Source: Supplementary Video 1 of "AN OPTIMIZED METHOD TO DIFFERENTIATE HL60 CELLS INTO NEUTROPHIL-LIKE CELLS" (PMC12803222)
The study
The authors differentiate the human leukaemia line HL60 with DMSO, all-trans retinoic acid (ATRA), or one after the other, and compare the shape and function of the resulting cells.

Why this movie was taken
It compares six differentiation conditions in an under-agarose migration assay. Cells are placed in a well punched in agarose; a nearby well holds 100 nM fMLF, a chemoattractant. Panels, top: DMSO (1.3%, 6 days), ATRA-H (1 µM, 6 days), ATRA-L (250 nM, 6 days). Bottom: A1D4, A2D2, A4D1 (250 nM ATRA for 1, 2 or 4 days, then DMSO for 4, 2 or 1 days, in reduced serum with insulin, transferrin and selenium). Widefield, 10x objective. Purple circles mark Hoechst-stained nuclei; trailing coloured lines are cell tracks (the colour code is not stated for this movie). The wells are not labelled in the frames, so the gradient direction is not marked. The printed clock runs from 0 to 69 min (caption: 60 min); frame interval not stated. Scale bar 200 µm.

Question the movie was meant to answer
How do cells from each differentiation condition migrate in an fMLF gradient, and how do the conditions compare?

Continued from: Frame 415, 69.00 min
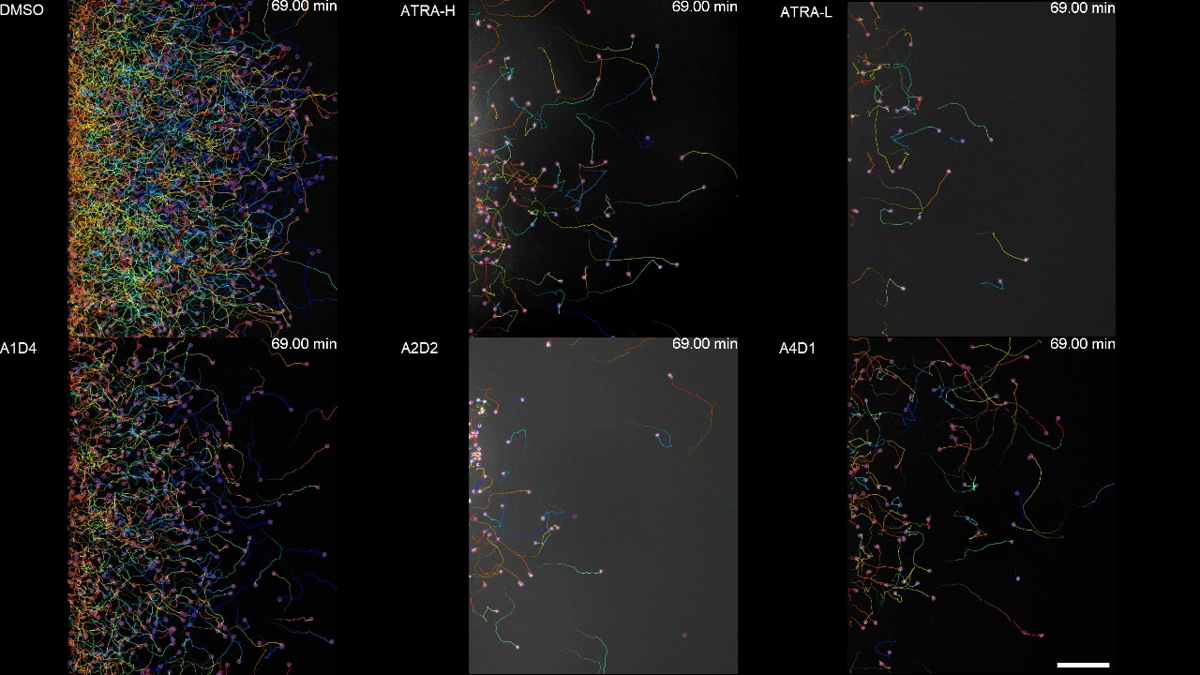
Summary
HL60-derived neutrophil-like cells squeeze under agarose by amoeboid crawling. In neutrophils, fMLF acts through FPR1 and Gi to bias a Rac-driven actin front and a myosin II-driven rear; the movie shows only the resulting nuclear paths. At 0 min few cells have entered, nearly all along one edge. By 18 min DMSO and A1D4 send in broad, dense fronts; the other conditions send far fewer cells, although ATRA-H and A4D1 leaders advance about as fast, near 20 µm/min. By 35.5 min a lone DMSO cell and an ATRA-H cell pass 700 µm, while the A4D1 leader and an ATRA-L cell stall. Later resumptions suggest that polarity was lost or reoriented while the propulsive machinery survived. By 53.5 min leaders in several conditions make long runs at roughly 25–40 µm/min, fastest in ATRA-H, while neighbours turn. By 69 min DMSO cells are leaving the field, A1D4 leaders reach about 1 mm, and reversals occur deep in the gap. Guidance therefore seems more variable than propulsion.

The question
The movie answers partly. All six conditions yield motile cells. DMSO and A1D4 send in by far the most, as broad fronts (18, 35.5 and 69 min). ATRA-H and A4D1 give intermediate numbers with a few long runs and many curving paths; A2D2 gives a few far runners beside a persistent cluster; ATRA-L recruits few cells and advances least. Leader speeds overlap, although typical A1D4 cells are slowest (about 15–17 µm/min against 20–30). From 18 to 44.5 min, separated cells head outward most consistently in DMSO and A1D4; afterwards A1D4 loses much of this, and ATRA-L and A4D1 are weak. Part of the contrast arises because cells ahead of a crowd are those that ran straight. Elsewhere, DMSO-treated HL60 cells crossed Transwells about twice as often as ATRA-treated ones, without statistical significance (PMC12416653). A firm ranking is not possible: starting numbers differ, each condition has one field, leaders escape, and neither an unmarked gradient nor a no-fMLF control separates guidance from dispersal. In the study's second movie A1D4 outnumbers and outruns DMSO toward fMLF, so the order of those two is not settled here.

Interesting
First, fast cells reverse deep in the gap: in DMSO from about 54.5 min, in A4D1 from about 57 min, in ATRA-H from about 61 min and in A2D2 by 69 min. One A4D1 cell runs, pauses ten minutes, runs, pauses and returns, so one cell can switch among all these states. The reversals are clear; receptor desensitization, gradient flattening or relayed signals are only possible causes. Imaging a fluorescent tracer for the gradient, with FPR1 internalization and uniform-fMLF controls, would separate them.

Second, the A2D2 cluster stays at the entry edge for 69 min while other A2D2 cells run far. A2D2 has the shortest schedule, four days, and FPR1 usually appears only after five or six days in a closely related line (PMC6090850), so incomplete maturation is a plausible guess; adhesion, death or confinement are others. I am confident of the split, not its cause. Viability dye, CD11b and FPR1 staining, and F-actin imaging of the same cells would help.

Third, three A4D1 cells converge near 570 µm by 44.5 min, and two then travel within about 25 µm of each other until 53.5 min before parting; returning cells meet again near 700 µm at about 61 min. LTB4 relay, known in neutrophils (PMC8262914), or path following is possible, but chance keeps confidence low. BLT1 or 5-lipoxygenase inhibition, diluted loading and comparison with randomized tracks would test this.

